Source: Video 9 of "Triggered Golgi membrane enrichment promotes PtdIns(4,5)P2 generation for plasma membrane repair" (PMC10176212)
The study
The authors puncture the epidermis of living young adult C. elegans with a microinjection needle and film how the wounded cell membrane is repaired. The cell is hyp7, a large syncytium (many nuclei in one shared cytoplasm) covering much of the body. They ask where phosphoinositide lipids at the wound come from, and whether the Golgi apparatus has any part in repair.

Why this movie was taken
It is part of the description of Golgi markers in wounded animals that are otherwise untreated. The worm expresses GFP::MANS-2 (green), a marker of the medial Golgi, under the adult epidermal promoter col-19. In this cell, Golgi markers normally appear as scattered puncta rather than one stack near a nucleus. There is one panel, a single confocal plane, with frames 30 s apart for about 80 min. The printed clock (h:min:s) runs from 00:05:00 to 01:25:30, presumably time since wounding. No pre-wound frame is included, and the wound is not labelled in the frames shown. Scale bar 10 µm.

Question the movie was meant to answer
Does the distribution of this Golgi marker change over time after needle wounding, and if so, when and where?

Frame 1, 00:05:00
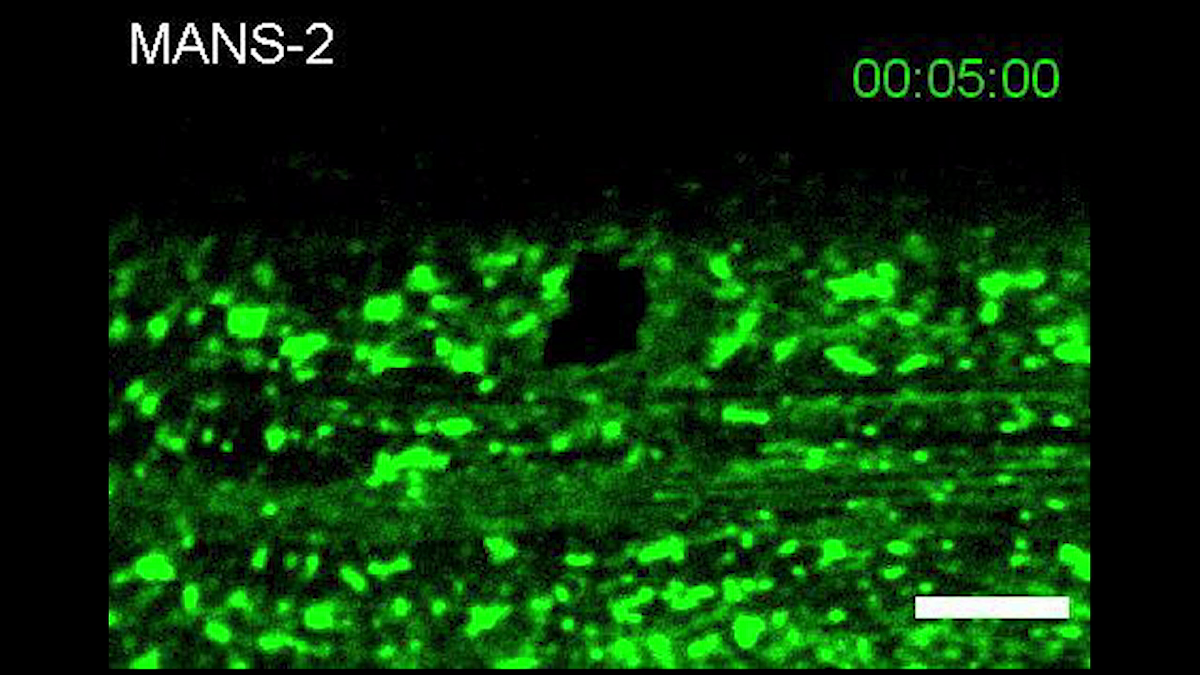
The cell in view is hyp7, the syncytial epidermis that lies under the cuticle, secretes it and shares one cytoplasm among many nuclei. Its Golgi is dispersed as many small stacks, each processing proteins and lipids locally. GFP::MANS-2, a mannosidase-type enzyme resident in the medial cisternae, reports where those stacks are; it does not report phosphoinositides or secretion directly. A needle puncture opens the plasma membrane, and the cell must reseal it with membrane and cytoskeleton brought to the site. The experiment asks whether Golgi membrane joins that response, by moving, clustering or fragmenting near the wound.

At 5 min the Golgi is still scattered: discrete puncta and larger, irregular clusters fill the epidermis on all sides. They are sparser and smaller in the longitudinally striated band, which could be hyp7 thinned over body-wall muscle or the lateral seam; this marker alone can't tell. One sharp-edged gap, about 6–7 µm across, lacks even the diffuse signal and is probably the puncture, though a nucleus or vacuole could also exclude the marker. A few puncta lie close to its edge, but no continuous Golgi ring surrounds it. Without a pre-wound frame, I can't tell whether the larger clusters are normal or an early response, so this frame serves as the baseline.

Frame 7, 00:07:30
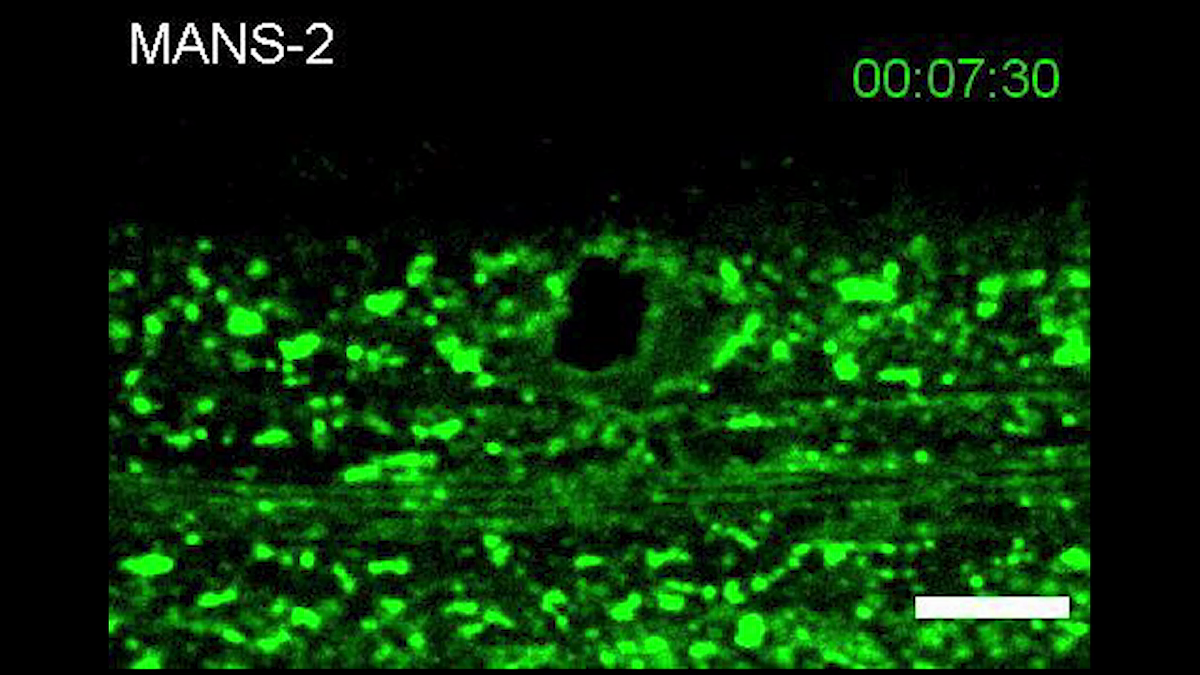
The Golgi is remodelling locally, but it has not been recruited to the wound. Most large MANS-2 clusters on both sides of the gap keep their positions, so stacks are not streaming toward it. Some change shape: the cluster beside the striated band stretches along it, another flattens and small puncta appear beneath it, and an elongated one on the far side of the gap gives way to separate pieces. Cisternae may be splitting or being pulled along the cytoskeleton, but stacks crossing a slightly shifted focal plane could look similar. Because these changes also occur well away from the gap, they may be ordinary turnover.

The gap itself loses its angular corner and becomes a smoother, slightly narrower oval, about 6 by 7 µm, which favours a relaxing or contracting wound edge over a fixed nucleus. Around it, diffuse marker forms a hazy collar with few bright puncta, most clearly on one side and below. This could be cytoplasm or dispersed Golgi membrane; it is not yet a ring of stacks.

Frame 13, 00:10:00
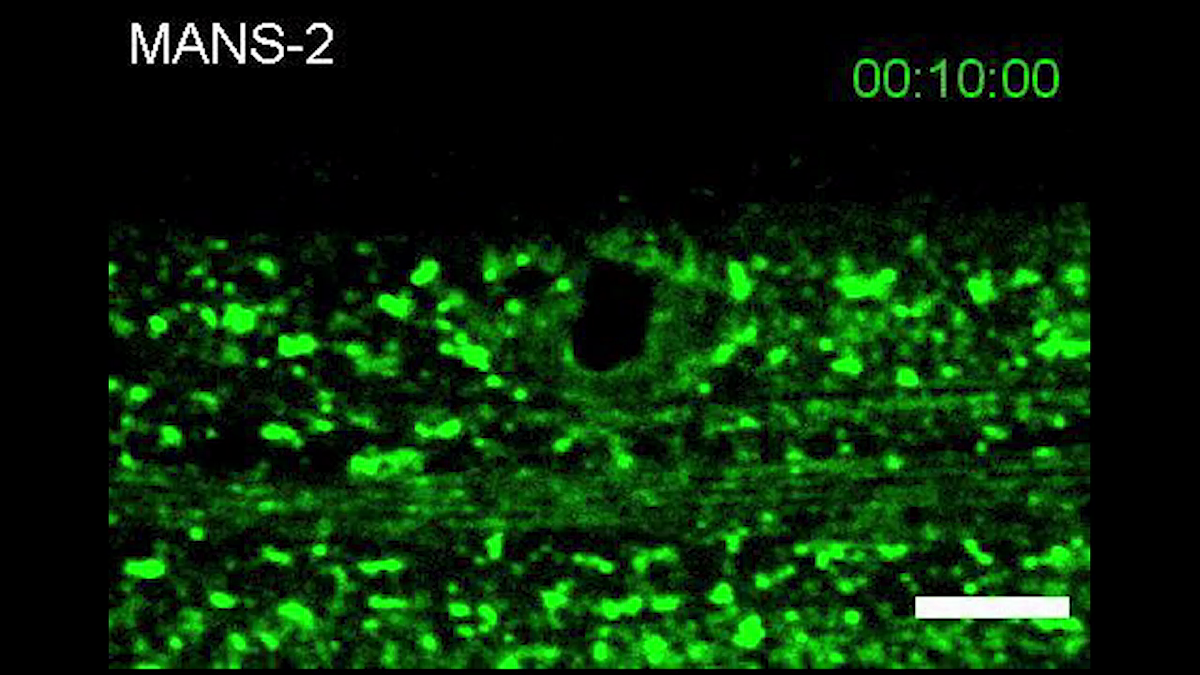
Hyp7 appears to be slowly closing the gap, still without bringing Golgi stacks to its edge. One side of the edge, with the lower corner, advances by about 1 µm while the opposite side barely moves, leaving a tilted opening of roughly 5 by 7 µm. Clusters farther away mostly hold their places, so this is local movement of the edge and not drift of the worm. Polymerising actin could push the edge in; in other needle wounds of this cell it forms a closing ring that myosin restrains rather than drives (PMC7855202). Cytoplasm spreading into the gap would look the same, and this marker can't tell them apart.

The diffuse MANS-2 collar now also shows on the advancing side, a few micrometres wide and poor in bright puncta, with larger clusters at its outer border. Cytoplasm or fine membrane probably fills it while stacks are kept out.

The cluster beside the striated band has shortened and thickened again, and the small puncta seen under the flattened one have gone. My earlier suggestion of cisternal splitting is therefore weaker; reversible shape or focus changes fit better.

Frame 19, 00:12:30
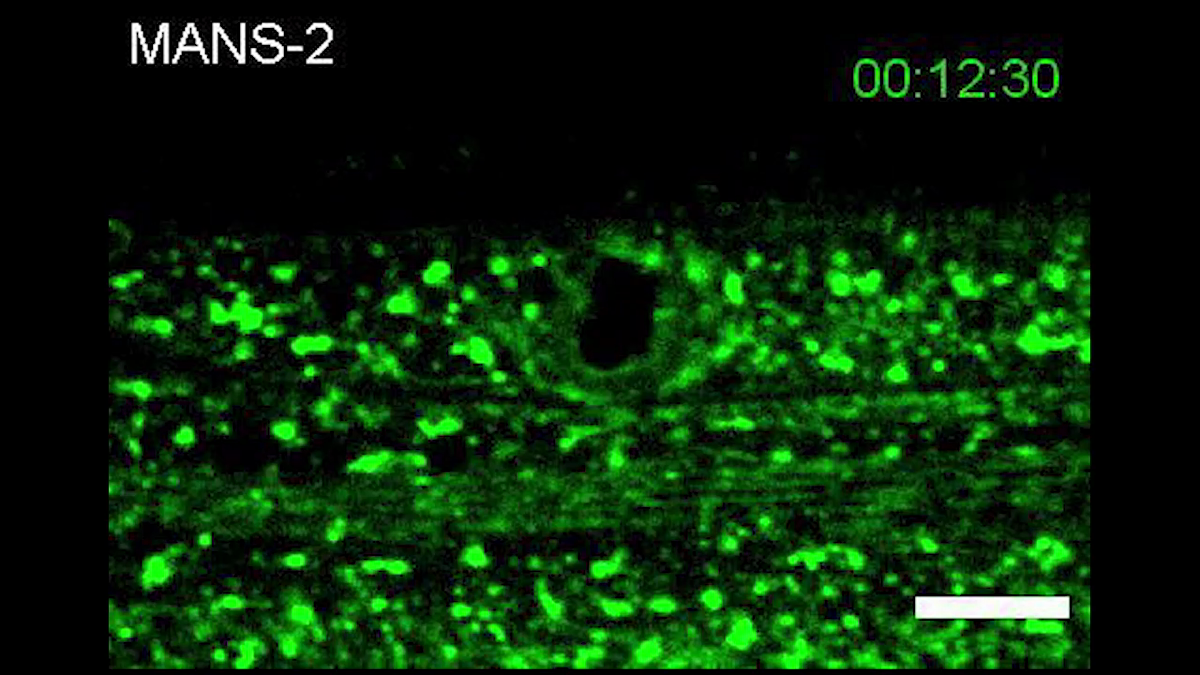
The worm's body now shortens along its axis and carries the Golgi of hyp7 with it. Clusters on either side of the gap shift toward it by roughly 0.5–1 µm, farther ones more than nearer ones and mostly keeping their arrangement, so individual stacks are not travelling. Rows of clusters on both sides of the striated band shorten by the same 3% or so. A pull from the wound should be strongest beside it and fade with distance, so a change in body-wall muscle tone fits better than wound contraction. The gap narrows only slightly, to about 5 by 7 µm, about as much as the tissue around it.

The diffuse MANS-2 collar becomes more organised: faint curved bands gradually emerge around its lower side, a few micrometres out from the edge. These could be fine Golgi membrane aligned around the wound, or epidermal folds bent by tension. Stacks still form no ring at the edge itself. Away from it, one large cluster separates into two while others merge into a chain, which fits ongoing Golgi remodelling not specific to the wound.

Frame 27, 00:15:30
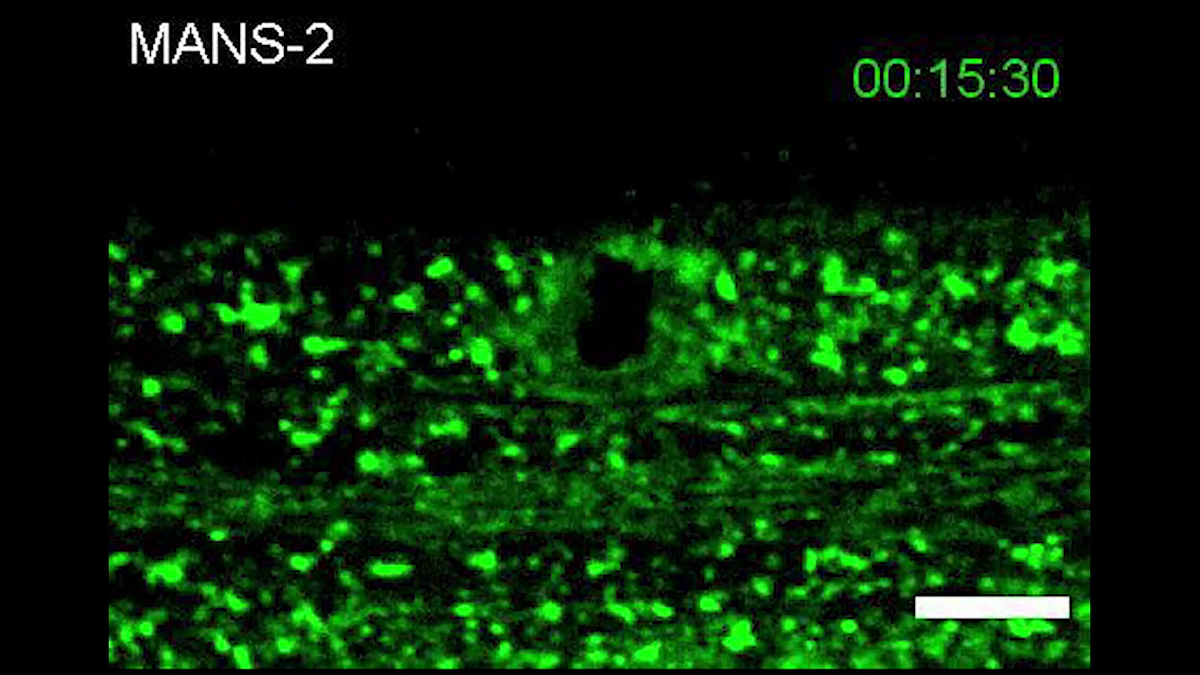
MANS-2 membrane starts to build up around the gap. The diffuse collar brightens by about 15% while the rest of the epidermis dims slightly, probably from bleaching, and the tissue is compressed by only about 3%, so marker is being gained locally or is coming in from another plane. The collar becomes broader and more even, especially on the side that was dim, and brightens along the upper edge. The curved bands below the gap meanwhile soften into haze, which weakens my idea of stable, aligned Golgi membrane; transient folds or a small focus change now fit better. Brighter haze could mean small Golgi-derived vesicles or ER carrying the enzyme, or simply thicker cytoplasm. Large stacks still stay mostly outside it.

The opening stays at about 5 by 7 µm while axial shortening continues: clusters beside the gap shift toward it by about 0.3–0.5 µm, and those farther out by about 0.7 µm.

Well away from the gap, one compact cluster beside the striated band stretches and moves until it meets a neighbouring chain, while an elongated cluster shortens. Golgi remodelling therefore continues without being directed at the wound.

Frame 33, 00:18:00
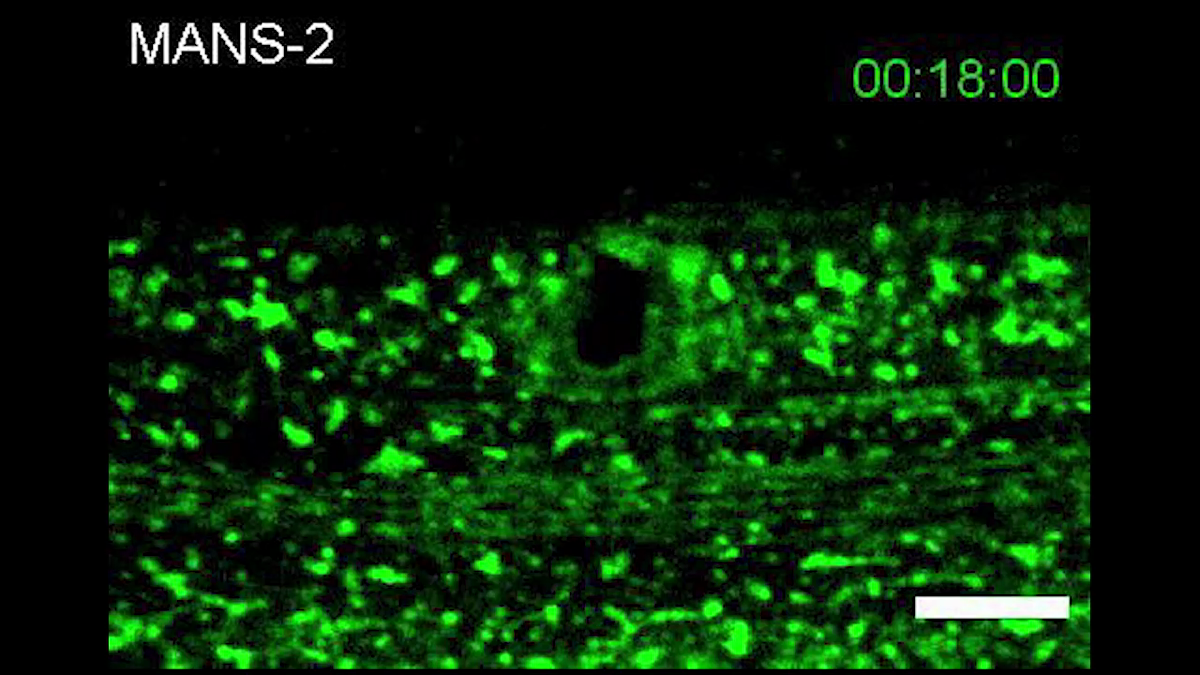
The flank carrying the wound keeps shortening along the body axis, while MANS-2 membrane in the collar starts to concentrate in patches. Clusters on both sides move toward the gap, by about 0.4–0.6 µm near it and up to about 0.9 µm farther out, and the opening narrows by less than half a micrometre. Movement that grows with distance is what shortening of the body would give, not a pull from the wound edge. Clusters beyond the striated band converge much less this time, so the worm may be bending slightly toward the wounded side.

At the upper collar, on the side away from the striated band, haze condenses within about 2 min into a bright patch 2–3 µm from the edge, and the rest turns more granular. Small Golgi elements may be gathering there, though local thickening could look similar; there is still no ring.

Well away from the gap, a two-part cluster rounds into one body, a chain splits in two, and a bent cluster straightens, so ordinary Golgi remodelling continues.

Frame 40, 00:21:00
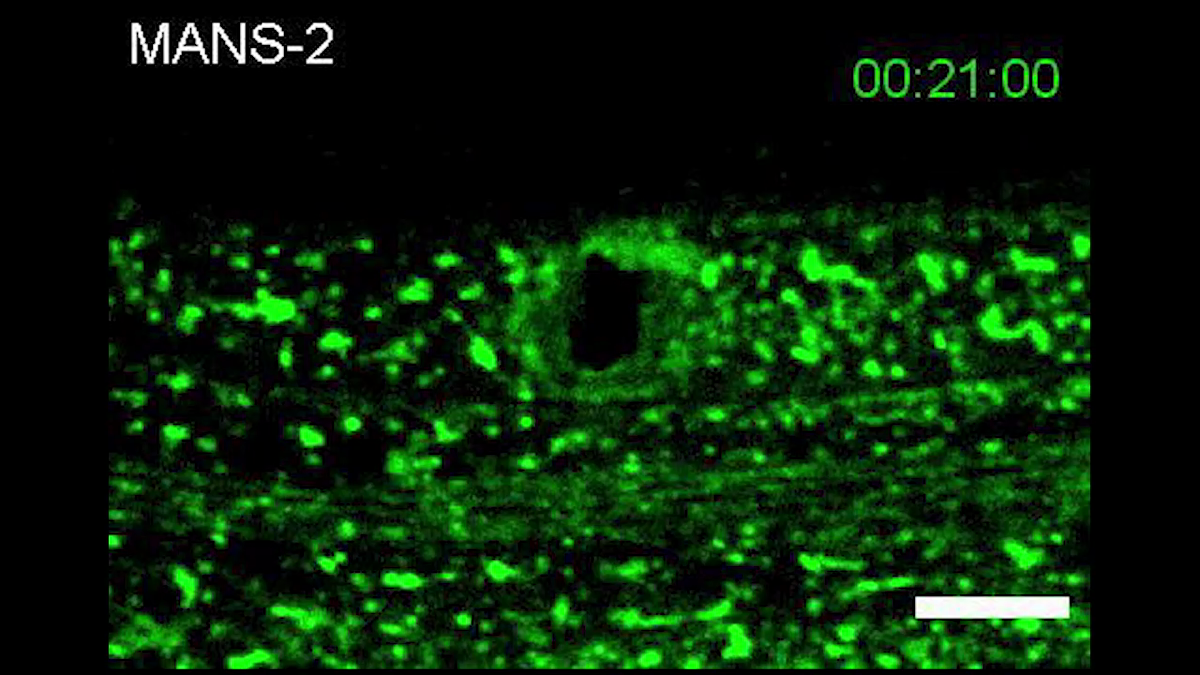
The fine MANS-2 material beside the wound gathers into an arc while the body goes on shortening. Golgi clusters on both sides move inward by about 0.5–1 µm, and rows on both sides of the striated band shorten by a similar 2.5–3.5%, so whole-body shortening now explains the convergence better than a contraction around the wound. The opening stays near 4.5–5 by 7 µm.

By about 20 min the bright patch at the upper collar has spread into a hazy band along that edge, which gains about 40% in brightness over the interval although the rest of the epidermis does not brighten. The other sides look smoother, with a brighter outer rim away from the patch. Small Golgi vesicles or fine cisternae could be accumulating here, but crowded cytoplasm or the ER would look similar. The marker now forms an uneven, diffuse ring, not a ring of intact stacks.

Far from the gap, a two-lobed cluster fuses and extends into a chain while another beside the striated band fades and breaks up, continuing the background remodelling.

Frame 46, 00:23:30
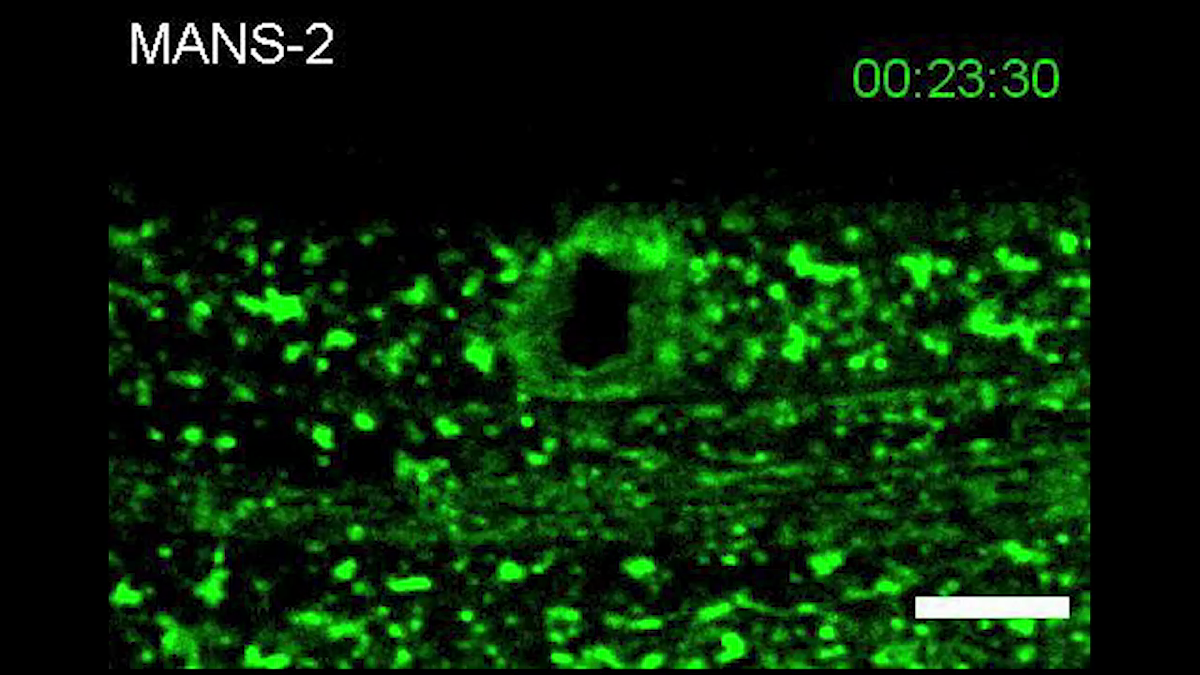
Hyp7 now holds the gap at about 4.5 by 7 µm while the MANS-2 haze around it becomes a more continuous collar, by now about 1.7 times as bright as the epidermis farther away. The side away from the shifting clusters and the lower edge brighten and fill in, making a diffuse band 2–4 µm wide, brighter toward its outer border, though the upper edge remains strongest and patchy. Fine Golgi elements or enzyme-bearing vesicles may be accumulating here, but packed cytoplasm or ER could give the same signal. Large stacks still mostly end at its outer border, so intact Golgi is not being drawn to the wound edge.

Axial shortening continues at about 3–4% on both sides of the striated band, and the tissue also slides as a whole: the gap and one set of neighbouring clusters move about 0.6–0.8 µm the same way, while near clusters opposite hardly move. This again looks like the body moving and not transport of stacks.

Beyond the striated band, an elongated cluster rounds up over about 2 min, so Golgi reshaping continues far from the wound.

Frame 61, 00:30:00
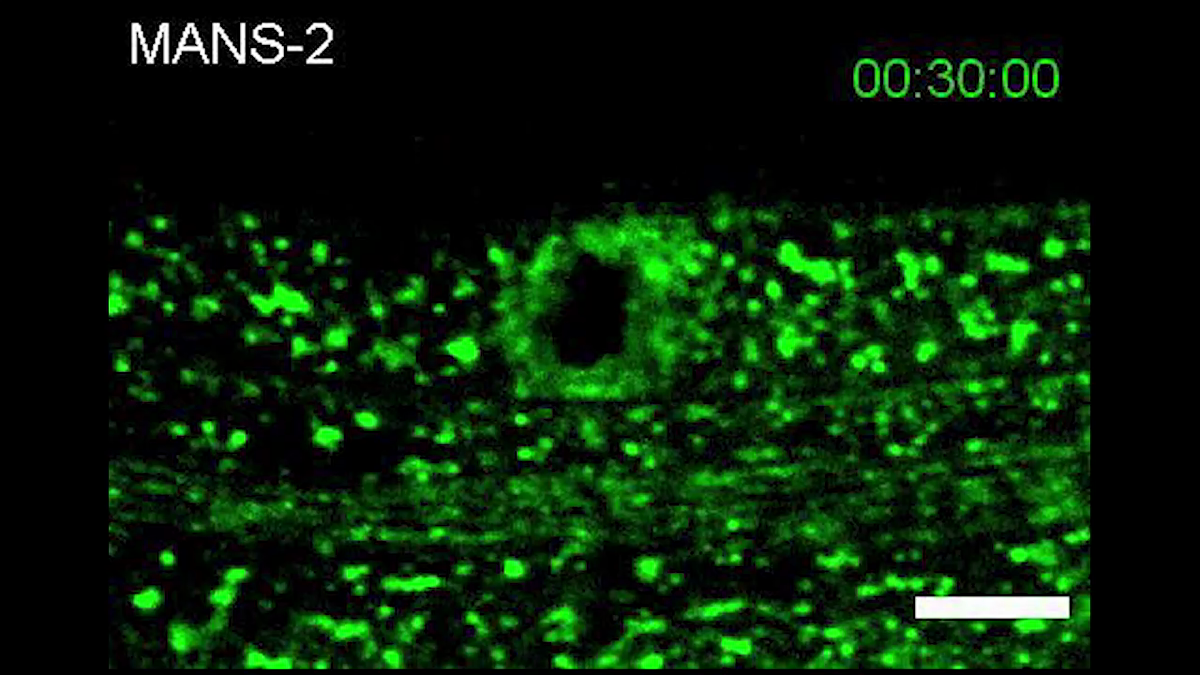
Hyp7 holds the gap open while the MANS-2 collar around it evens out into a ring. The opening stays at about 4.5–5 by 7 µm, so the slow narrowing seen earlier has stalled. From about 26 min the collar brightens and becomes granular on its dimmer lateral side, then along its lower edge; the upper part remains strongest. On average it is now nearly twice as bright as the epidermis away from the wound, which keeps dimming. The brightest material lies about 1–3 µm back from the gap, with dimmer haze inside. This favours fine Golgi elements or enzyme-bearing vesicles collecting in a belt around the wound, though ER or thickened cytoplasm remains possible.

Intact stacks still aren't recruited: the bright cluster just outside the collar moves about 1 µm outward, but the gap edge beside it shifts about 0.5 µm the same way, so it recedes only about 0.5 µm. Clusters farther out on both sides move inward by about half a micrometre, as in continued axial shortening.

Away from the wound, an irregular cluster bordering the striated band breaks into small pieces within about 3 min, and a large one on the opposite side of the gap divides, so remodelling remains widespread.

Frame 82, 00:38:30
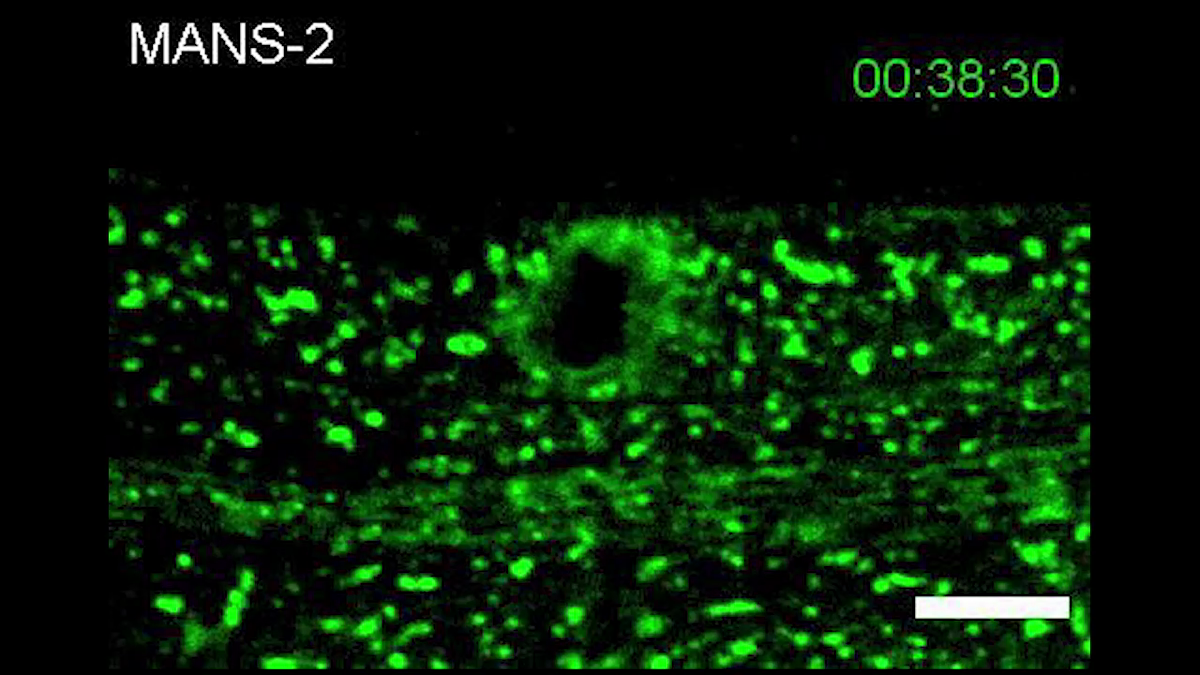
Hyp7 holds the gap at about 5 by 7 µm, so closure remains stalled, while the MANS-2 collar keeps its marker but loses some of its evenness. The ring stays nearly continuous until about 34 min. Along its lower side the smooth band then gives way to a few brighter puncta in dimmer haze by 38.5 min, while the upper side, away from the striated band, remains brightest. Overall the collar fades by about 8% and the epidermis away from the wound by about 11%, so most of the dimming is probably bleaching and not loss from the wound. On the lower side fine Golgi elements may be coalescing; more stacks also appear along the nearby body edge late in the interval, so a tilting focal plane could produce part of this change.

Intact stacks still show no clear recruitment. Clusters on one side shift toward the gap by about 0.5–1 µm, those beyond the striated band move similarly, and near clusters opposite barely move, which fits tissue displacement. Far from the wound, two neighbouring clusters join into a beaded rod, so background Golgi remodelling continues.

